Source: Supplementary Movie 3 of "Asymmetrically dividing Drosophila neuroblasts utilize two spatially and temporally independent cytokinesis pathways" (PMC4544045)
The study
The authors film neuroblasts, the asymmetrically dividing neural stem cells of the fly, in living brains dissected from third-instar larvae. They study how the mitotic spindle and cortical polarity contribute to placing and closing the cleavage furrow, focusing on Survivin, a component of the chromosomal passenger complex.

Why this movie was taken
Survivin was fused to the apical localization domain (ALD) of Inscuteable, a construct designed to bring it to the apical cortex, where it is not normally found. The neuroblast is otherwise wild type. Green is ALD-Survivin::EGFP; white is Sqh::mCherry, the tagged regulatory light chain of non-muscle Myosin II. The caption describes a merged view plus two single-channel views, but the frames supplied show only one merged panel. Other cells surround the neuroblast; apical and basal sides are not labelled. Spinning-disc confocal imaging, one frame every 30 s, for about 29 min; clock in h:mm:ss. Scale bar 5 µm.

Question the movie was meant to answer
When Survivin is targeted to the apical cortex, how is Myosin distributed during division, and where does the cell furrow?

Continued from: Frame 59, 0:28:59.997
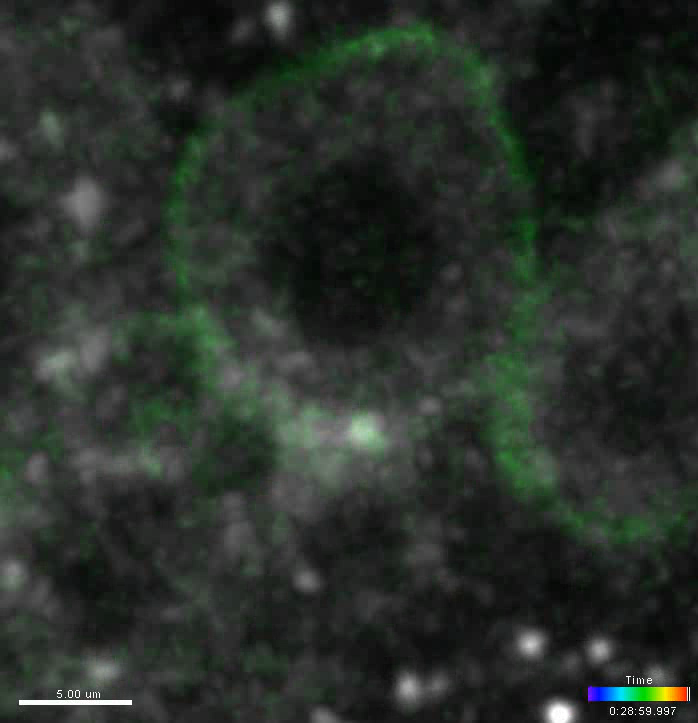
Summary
A larval neuroblast divides asymmetrically by removing Myosin from its apical cortex early in anaphase, then from its basal cortex, while polarity and spindle cues place the furrow. Here ALD-Survivin lined the apical cortex throughout. From 0:00:00 to about 0:11:00 the cell was in late interphase or prophase: Myosin stayed out of the nucleus and showed brief cortical patches, plus one compact flank focus that lasted over five minutes. By 0:11:30 Myosin filled the interior, indicating nuclear envelope permeabilization, and the cell was nearly round by about 0:16:30. Myosin surrounded the metaphase cortex until about 0:19:30, left the apical cortex by 0:20:30 and the basal pole by 0:21:30, remaining on two flank segments. The basal half narrowed from about 0:21:00, the flanks were concave by 0:22:30, and the ring closed by 0:26:00, while the apical cortex expanded, probably because it was softer than the contracting side. The large apical daughter then re-formed a nucleus-like, Myosin-poor centre, and Myosin and ALD-Survivin overlapped in a probable midbody from 0:27:30.

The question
In this cell, Myosin followed the normal sequence: cortex-wide in metaphase, apical clearing (0:20:00–0:20:30), basal clearing about a minute later (0:21:30), then a lateral ring. The order and delay match those reported for wild type (PMC5680339), and a wild-type neuroblast with Survivin::GFP from the same study clears in the same order and also furrows basally. The only furrow here formed basally (0:21:00–0:26:00) and left a large apical daughter. Apical Survivin neither retained Myosin there during anaphase, apart from a small speck, nor induced an ectopic furrow. The movie answers clearly where this cell furrows and how its Myosin is distributed, but only partly whether apical Survivin has an effect. It shows one cell, one plane and no matched control, with frames 30 s apart, so a small furrow shift or timing change could be missed. Whether other passenger proteins or active Aurora B reached the apical cortex is unknown.

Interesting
First, ALD-Survivin gathered into a dynamic apical focus with a small outward peak (about 0:05:30–0:19:30), which was lost at anaphase. It may mark a polarity-protein cluster or a membrane fold; actin-based apical protrusions that form at mitotic entry and disappear in anaphase are known in neuroblasts (PMC10331462). The clustering is clear; its cause is uncertain. Imaging a membrane marker with Par-6 or aPKC in 3D, with and without Arp2/3 inhibition, would separate these.

Second, the construct formed a faint mid-cell pool soon after nuclear envelope breakdown (0:12:00), a bar across the division axis from about 0:14:30 that was gone by 0:19:00 to 0:19:30, and a spot with the midbody from 0:27:30. Some ALD-Survivin probably enters passenger complexes despite its cortical tether. I am fairly confident that the bar and midbody pools are real, less so that the bar is chromosomal, since chromosomes are unlabelled. Co-imaging with INCENP and chromosomes, plus a Survivin mutant unable to bind the complex, would test this.

Third, the apical cortex advanced almost 5 µm from 0:20:30 to 0:24:30, about 4 µm after allowing for drift, while ALD-Survivin fell to about a third of its metaphase level. A neighbour's outline kept its brightness, so bleaching is unlikely. Dilution alone would need the domain's area to nearly triple, so disassembly of the polarity domain, known for aPKC in anaphase (PMC6524966), probably contributes alongside stretching or new membrane. Comparing total with local construct signal alongside a membrane marker in 3D, and laser-cutting the flank Myosin, would test dilution and pressure-driven expansion.

